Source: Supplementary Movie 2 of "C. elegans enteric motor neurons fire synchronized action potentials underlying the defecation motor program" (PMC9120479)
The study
The authors examine the electrical properties of two GABA motor neurons of the worm's enteric nervous system, AVL (cell body in the head, axon running towards the tail) and DVB (cell body in the tail), and how their activity relates to the intestine and to the defecation motor program, a rhythmic behaviour repeated about every 45 s.

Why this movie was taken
It illustrates the two-colour imaging of a freely moving worm (L3-L4 stage, on agar with bacteria), kept in view by a tracking microscope, around one defecation cycle. The worm co-expresses GCaMP6f (calcium sensor, green, brighter when calcium rises) and mCherry (red, calcium-independent reference for locating cells and correcting motion) in the intestine and all GABA neurons. The genotype is not stated in the caption; probably the imaging line in a wild-type background. By colour, left is mCherry and right is GCaMP6f, the same worm. 20x objective, recorded at 24 frames per second, described as real time. No clock, scale bar or labels are visible.

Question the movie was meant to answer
Where and when does calcium change in the intestine and GABA neurons during a defecation cycle, and does the reference signal change?

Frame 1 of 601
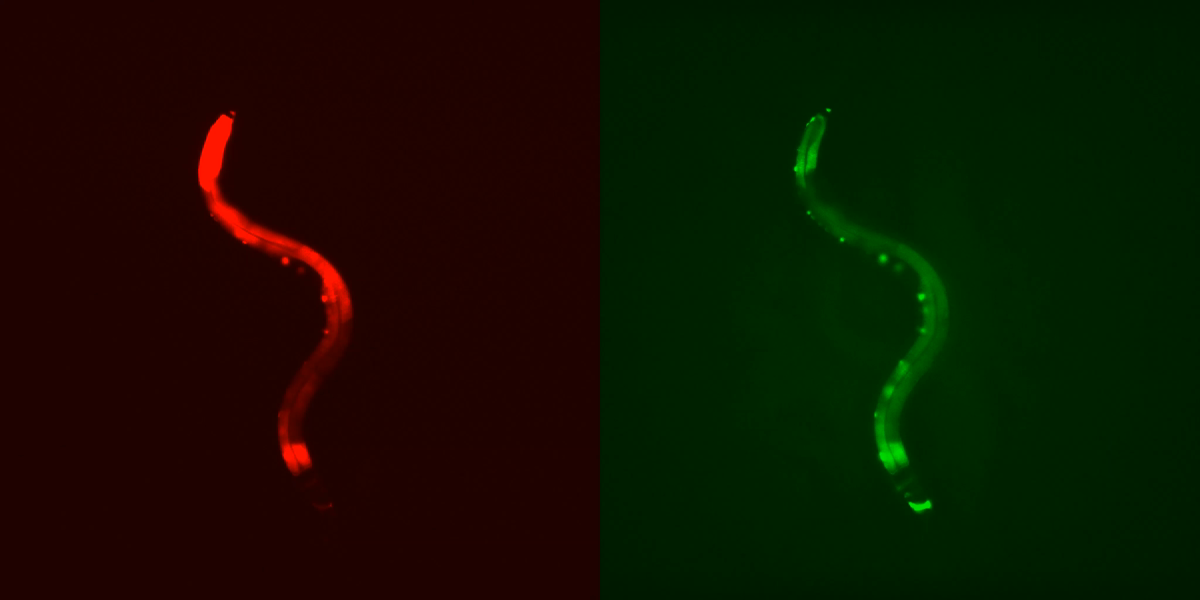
The worm is most likely in the quiet interval between defecation programs, with its head at the lower end. There, a compact GCaMP band fits the GABA neurons at the nerve ring, which include AVL, and the nearly dark gap behind it fits the unlabelled rear pharynx, followed by the brightly expressing first intestinal cells. At the opposite end the intestine stops bluntly, and a small spot just beyond it is probably DVB. Most spots along one flank are ventral cord GABA motor neurons. Two broader patches in the front half fill the space between flank and lumen, so they are probably parts of intestinal cells.

From other work, the intestine is the pacemaker: IP3-receptor calcium release usually starts posteriorly and spreads forward (PMC9374441). Posterior body contraction comes first; the intestine also secretes the peptide NLP-40, which activates AVL and DVB (PMC3784516). AVL helps trigger an anterior body contraction, and GABA from both neurons excites the enteric muscles, causing expulsion. The movie tests when and where those calcium signals appear.

The posterior intestine is saturated in mCherry yet only modest in GCaMP, consistent with low calcium before a wave. One frame cannot prove this, because expression varies along the gut: the first intestinal cells are bright for both reporters, so their GCaMP signal need not mean high calcium. A rise in GCaMP without mCherry would be the real evidence.

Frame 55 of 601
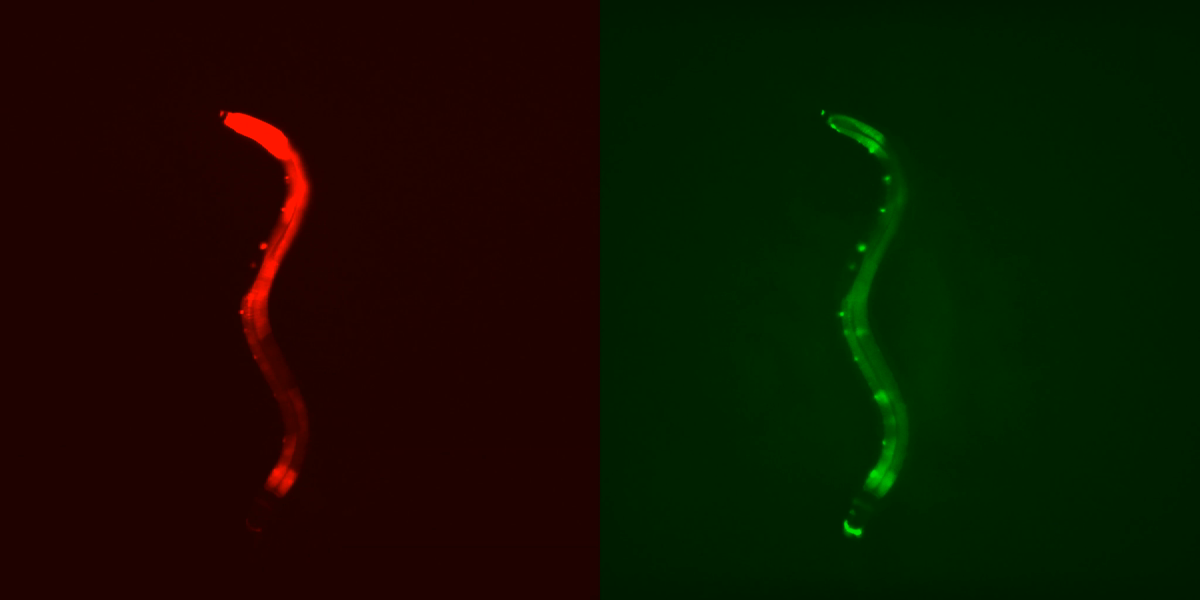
The worm crawls forward while most of its gut stays in the quiet phase. Body bends form near the head and travel toward the tail: the mid-body bend has moved into the rear half and a new one has taken shape behind the head. This covers about half an undulation in roughly 2 s, an unhurried pace that fits a worm on food, and it supports the head assignment, since worms mostly move forward.

The posterior intestine shows no sustained GCaMP rise and no front moving forward. In the front half, however, one patch on the ventral side of the gut tube brightens by roughly 40% while mCherry there stays level, so one intestinal cell is probably already raising its calcium. A fainter patch is just appearing at the mid-gut. These are local signals rather than a wave. GCaMP at the nerve ring and the tail spot, probably DVB, shows no sustained flash.

In other work, ventral cord GABA neurons relax muscle opposite the contracting side. They probably do so here, but their spots show no clear rhythm with the bends, and small changes could come from focus. The mCherry pattern moves with the body without brightening, although the saturated rear gut would hide small changes.

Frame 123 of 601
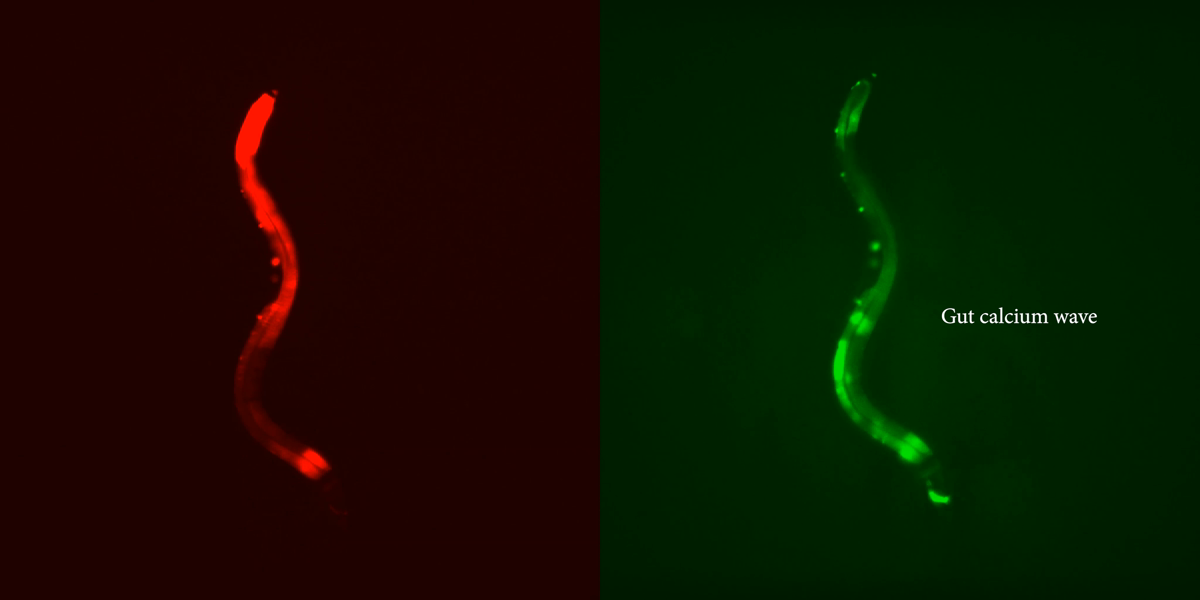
The intestine has entered its calcium phase in the mid-gut and the cells in front of it. GCaMP first brightens in a mid-gut patch near the start of the interval, then patches in front of it light up and join into a long streak along the ventral cord side, meeting the front-half patch that was already raised. This takes about 2 s, and the authors' caption "Gut calcium wave" appears partway through, at about 3.4 s. By the end, cells just behind the first intestinal cells begin to rise too. mCherry stays dim and level where GCaMP climbs, so calcium rather than motion or focus best explains it. In the first intestinal cells any change is matched by mCherry and says little about calcium.

The patchy advance suggests that individual cells fire in turn, probably by IP3-receptor release relayed through gap junctions. The posterior start known from other work (PMC4657007) is not evident: the rear gut shows no preceding GCaMP rise. A weak or poorly reported rise there remains possible.

The nerve-ring neurons and probable DVB show no clear transient yet, and I see no posterior contraction beyond crawling bends. The gut therefore visibly leads the neurons, as expected if it triggers them.

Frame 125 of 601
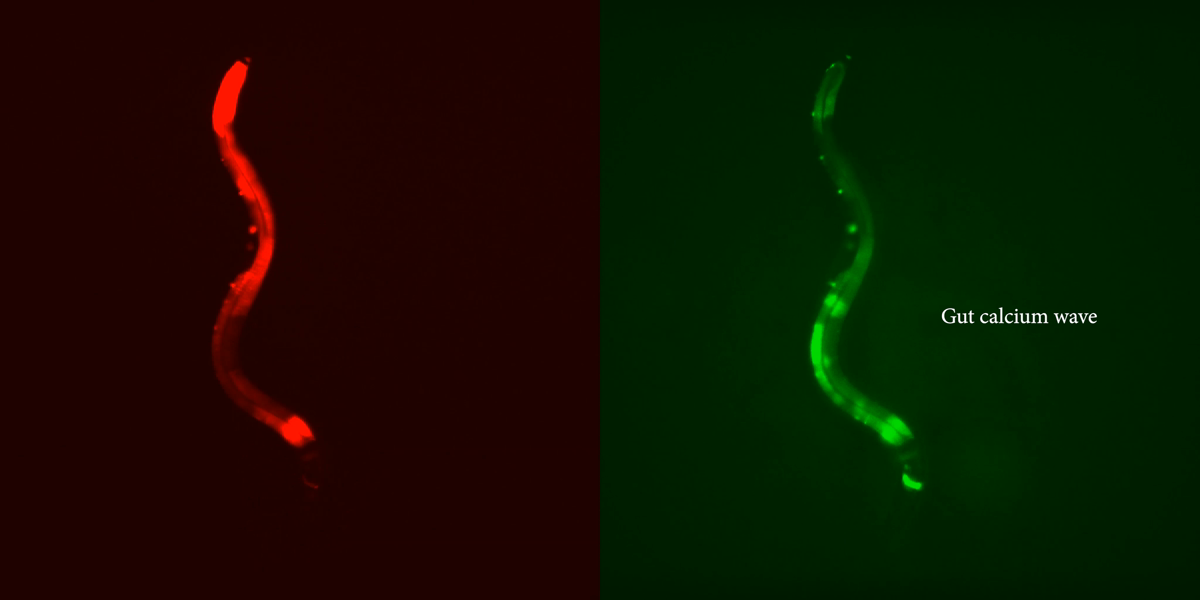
The intestine holds its calcium rise over these two frames, about 0.08 s. The mid-gut patch, the ventral streak and the first intestinal cells keep nearly the same GCaMP pattern, and the wave makes no resolvable advance. That fits a process lasting seconds: store release, cell-to-cell spread and calcium clearance, as well as GCaMP6f's own decay, are all slow compared with this interval.

The worm keeps its posture while head and tail shift together by a similar amount, partly sideways to the body. This is most likely the tracking stage recentring the animal, not a crawling stroke or a posterior contraction. The mCherry pattern travels with the body unchanged.

The nerve-ring band becomes slightly clearer in mCherry while its GCaMP stays similar, so focus or motion blur explains it better than calcium. AVL and probable DVB still show no convincing transient, so the gut remains ahead of the neurons.

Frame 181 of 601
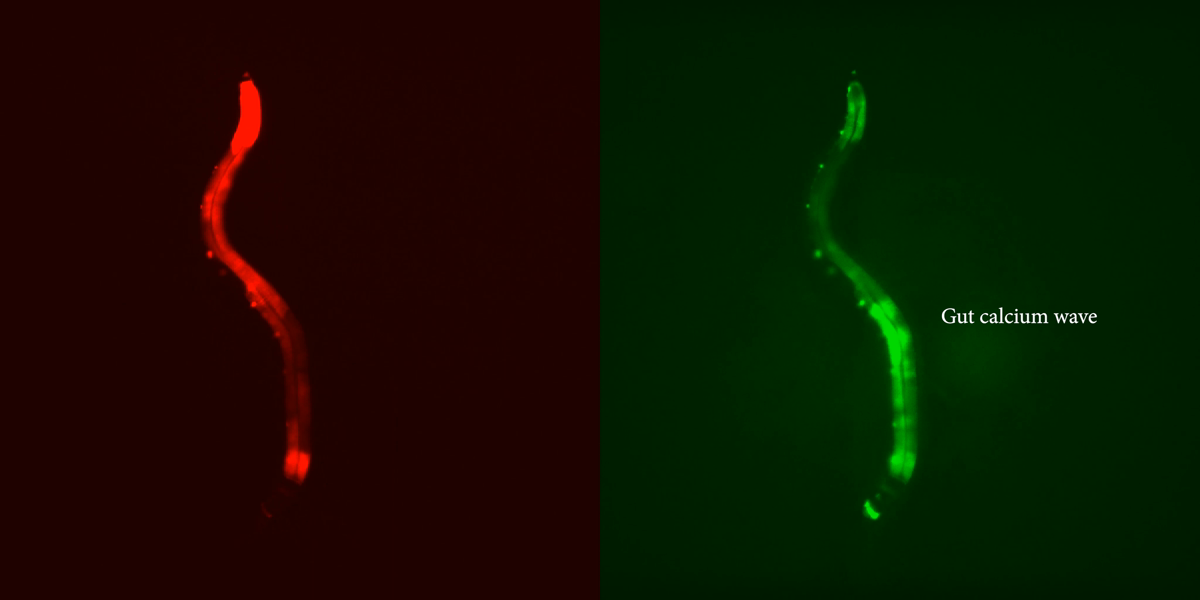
The anterior half of the intestine now shares the calcium rise. Over about 2.3 s the mid-gut patch and the ventral streak join into an almost continuous GCaMP band reaching the first intestinal cells, and the signal spreads across more of the gut's width. Neighbouring cells have probably been recruited through gap junctions, although the body's changing bend may account for some of the broadening. The same cells remain dim in mCherry, which again supports calcium.

The rear limit of the strong signal stays with the same mid-gut cells, so calcium there remains high while more forward cells fill in. The terminal gut shows slightly clearer GCaMP edges late on, but these vary with posture and focus and do not establish a posterior wave.

Crawling continues, with bends passing tailward. The saturated rear gut does not shorten noticeably, so no posterior contraction is evident. The nerve-ring GCaMP band mainly turns with the head, and probable DVB shows no clear transient: gut calcium can evidently stay high for seconds before any resolvable neuronal response.

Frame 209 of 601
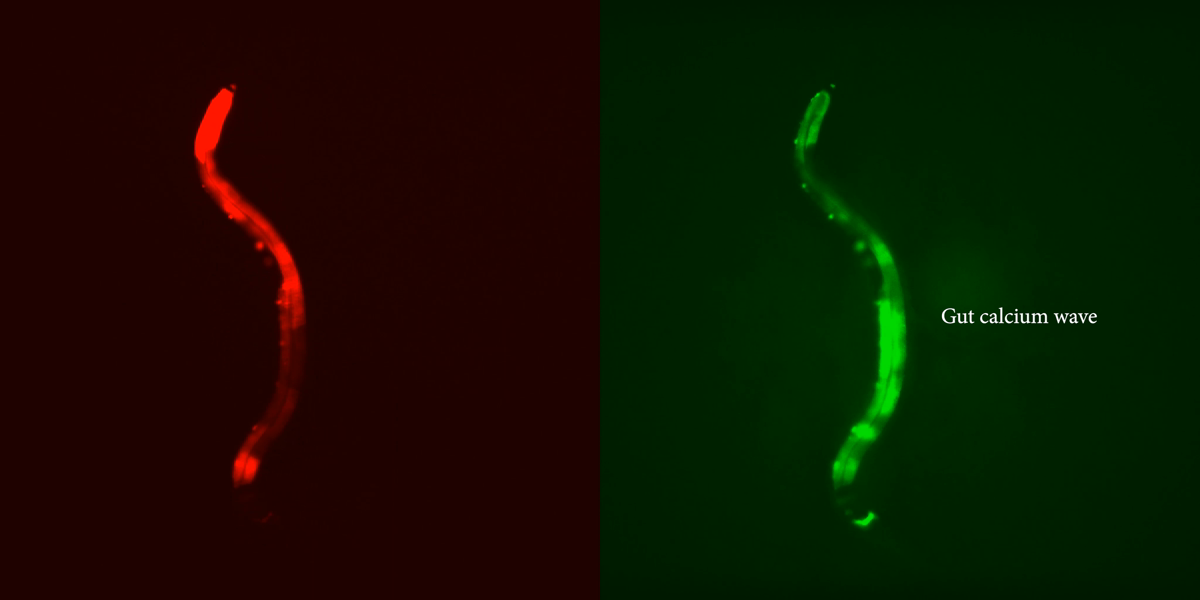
The intestine keeps calcium high in its anterior half, and the rise now reaches cells farther back as well. Over about 1.2 s the mid-gut cells that fired early become a broader, more even GCaMP block, and a patch just behind the first intestinal cells strengthens. Behind the block, across a dimmer gap, a new patch appears where the body bends: GCaMP there roughly doubles while mCherry changes little, so this is calcium spreading tailward rather than an effect of posture. The gap suggests that the next cells back can fire before those between them, through coupling that recruits cells unevenly or their own IP3-receptor release.

The first intestinal cells look fainter in GCaMP, but mCherry falls there by a similar proportion, so viewing angle explains it better than calcium recovery. The terminal gut holds its modest GCaMP, and its mCherry-filled segment does not shorten, so neither a rear calcium rise nor a posterior contraction is evident.

The nerve-ring neurons change shape as the head turns, without a clear brightening, and probable DVB remains faint. Neither shows the activation expected before expulsion.

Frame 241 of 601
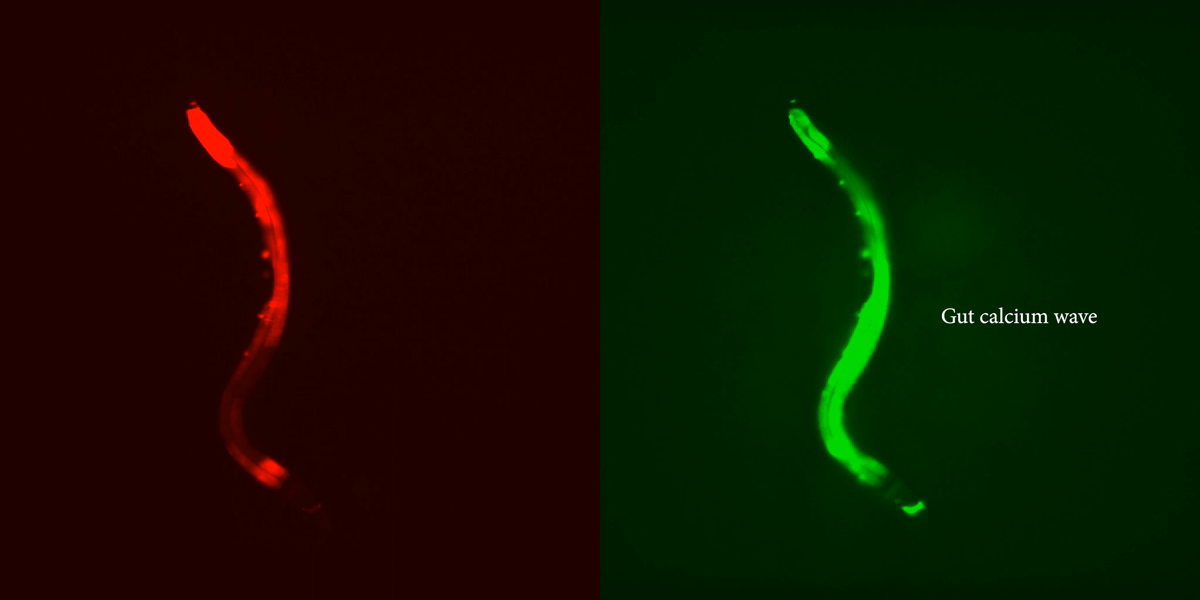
The intestine's calcium rise now runs from the first intestinal cells well into the rear half and has reached the terminal gut. Over about 1.3 s GCaMP fills the gap behind the mid-gut block and the gap to the first intestinal cells, then climbs in successively more posterior stretches, while mCherry there changes little. The rise therefore travels mainly from mid-gut to tail, several seconds after the mid-gut fired. Gap-junction coupling has probably recruited the late cells, with IP3-receptor release in each sustaining the rise. Much of the band is close to display saturation, so its peak cannot be judged.

The terminal gut brightens last, by more than half; mCherry saturation makes it a poor control there, but the gut just ahead shows the same rise with usable mCherry. In the final quarter second the rear gut begins to shorten, so far by only about 1% of gut length, which may be the onset of the posterior body contraction. Body bends also travel more slowly than before.

The nerve-ring band, including AVL, shows no clear transient, and probable DVB stays faint; gut calcium still leads.

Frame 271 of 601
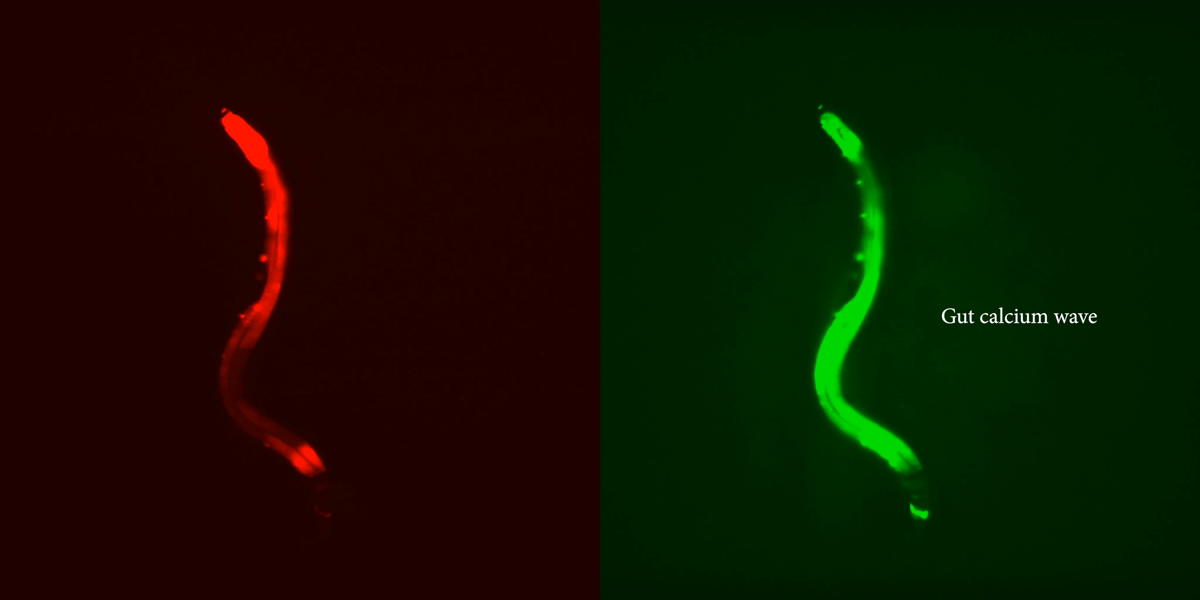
The posterior body contraction now takes place. Over about the first 0.7 s the rear third of the gut shortens, then holds, leaving the whole gut about 3% shorter than while crawling. The bright terminal mCherry segment loses nearly a tenth of its length and widens slightly, while spacing farther forward is unchanged, so this is a local squeeze rather than a bend. Crawling nearly stalls: the bends creep tailward and the posture changes little. In other work, calcium-driven proton release from the intestine triggers this contraction directly in muscle, and posture relaxes at the same time (PMC4657007). The order here fits, since the terminal gut's calcium rose just before it.

The intestine is near its fullest calcium. GCaMP stays at display saturation from mid-gut nearly to the first intestinal cells and still climbs a little in the stretches behind the mid-gut and in the terminal gut, where the signal fills the width of the tube. mCherry does not brighten to match. The first intestinal cells fluctuate with viewing angle, so their calcium cannot be read well.

The nerve-ring band still mainly changes shape with the head, and probable DVB shows no clear transient, so neuronal activation for expulsion is not yet evident.

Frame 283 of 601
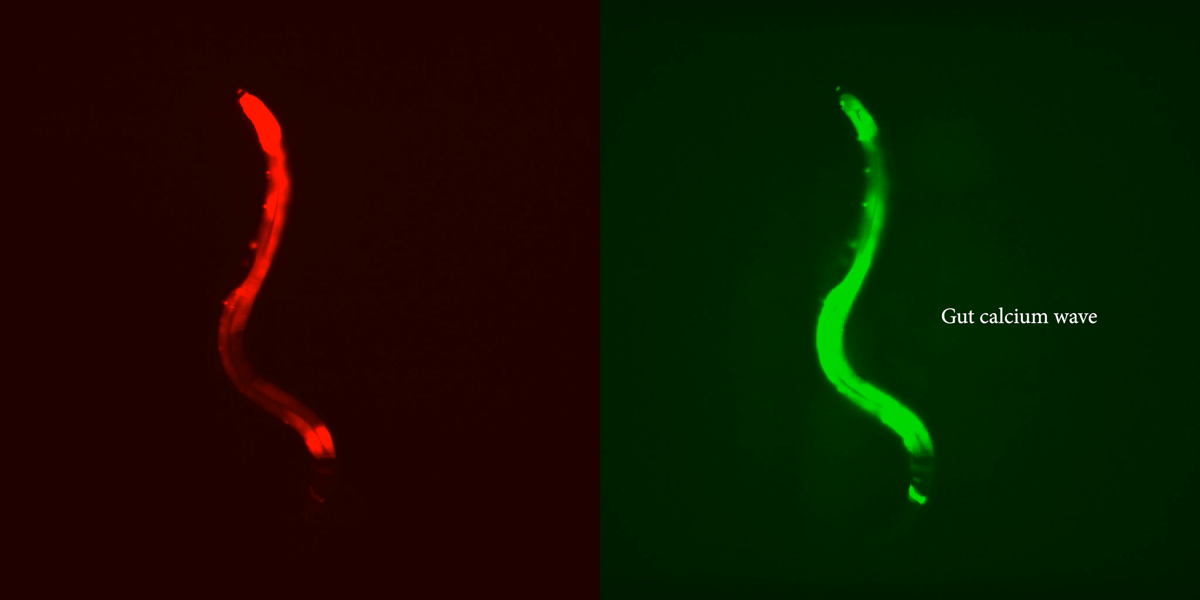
The worm holds its posterior body contraction while the intestine begins to clear calcium from the rear. The rear third of the gut stays about as short as before, and the gut as a whole remains about 3% below its crawling length, so the muscles keep their tension over this half second. Body bends scarcely advance, as expected while the rear is clamped.

The band from the mid-gut block to the first intestinal cells stays close to display saturation, while GCaMP fades by about a tenth in the streaky stretch behind the block, beside the same ventral cord neurons, and farther back. mCherry there shows no comparable loss. This favours early clearance, probably by pumps returning calcium to the ER. The terminal gut also loses some of its filled GCaMP appearance and becomes mottled, so its late rise was probably brief.

The nerve-ring band, which includes AVL, changes shape as the head turns but does not brighten clearly, and probable DVB stays faint. Neuronal activation is still not evident.

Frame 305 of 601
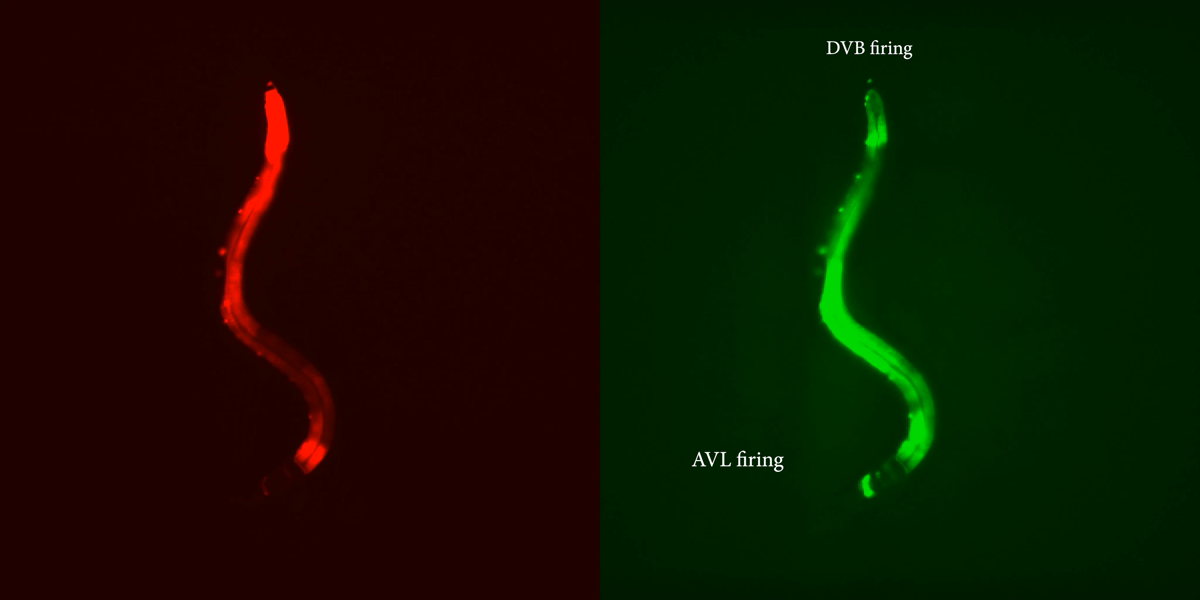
The posterior body contraction relaxes: the rear gut regains about half of its lost length over this 0.9 s. AVL in the head and DVB in the tail are now activated, according to the authors' captions, which appear together at about 12.4 s, some 9 s after the gut wave was captioned. The labels also confirm which end is the head. In other work, NLP-40 released by the intestine drives both neurons through the receptor AEX-2 (PMC3784516), so a shared gut signal could explain activation at opposite ends of the body.

The frames do not yet show it. The nerve-ring GCaMP becomes more compact, with spots emerging behind it, but the head is bending and mCherry spots there also become clearer. Small tail spots stand out against the dimmer terminal gut, without a DVB flash. GCaMP reports calcium, not voltage.

The intestine keeps its mid-gut block bright, while GCaMP fades at both ends: just behind the first intestinal cells, where a dark lumen emerges, and in the terminal gut. mCherry falls less in the forward stretch, so clearance is likely there. I see no definite expulsion.

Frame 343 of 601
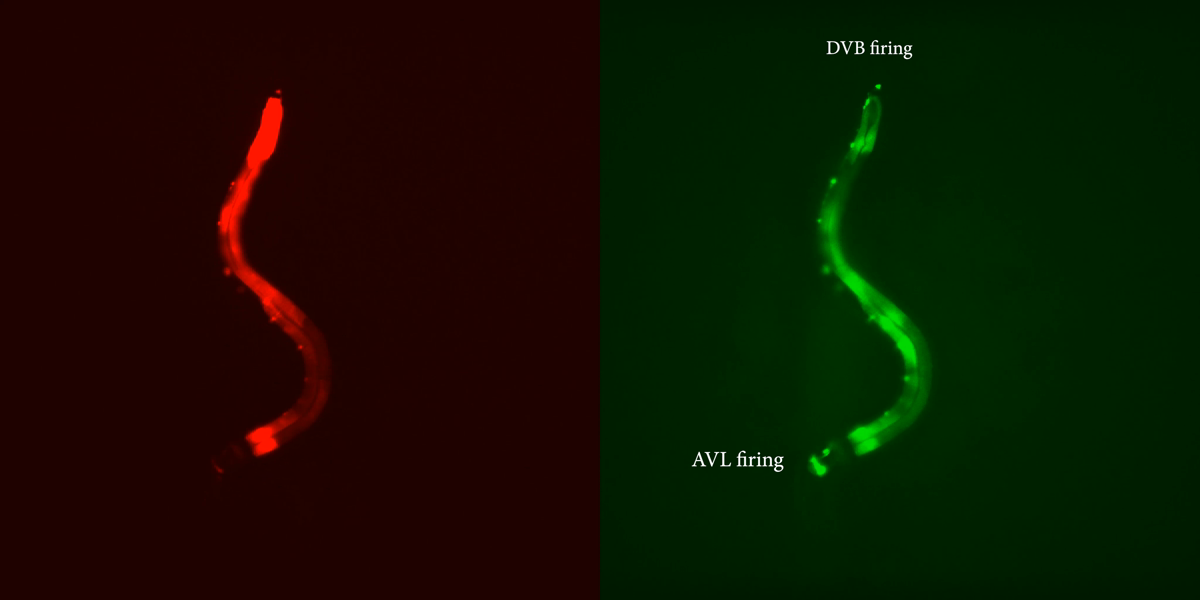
AVL and DVB are now visibly active, and the anterior body is contracting. From about 13.1 s a spot just behind the nerve-ring band, probably AVL although other GABA neurons lie nearby, brightens about threefold within roughly 0.6 s, far more than its faint mCherry. DVB's GCaMP spot beyond the gut doubles over a similar period, with mCherry steady, and is rising again at the end. These rises follow the captions by under a second and the onset of posterior contraction by about 3 s, the delay reported for DVB in other work (PMC3784516).

From about 13.6 s the front third of the gut shortens by roughly 7%, while the rear has returned to its resting length. This is most likely the anterior body contraction, which AVL helps trigger as anterior gut calcium falls (PMC4657007).

The intestine is meanwhile clearing calcium, probably as pumps return it to the ER. GCaMP fades behind the first intestinal cells and along the rear of the mid-gut block, leaving a narrower ventral streak, with no matching loss of mCherry. As the gut dims, ventral cord neurons stand out by contrast and need not be firing. The bends, nearly stalled, begin to move tailward again near the end.

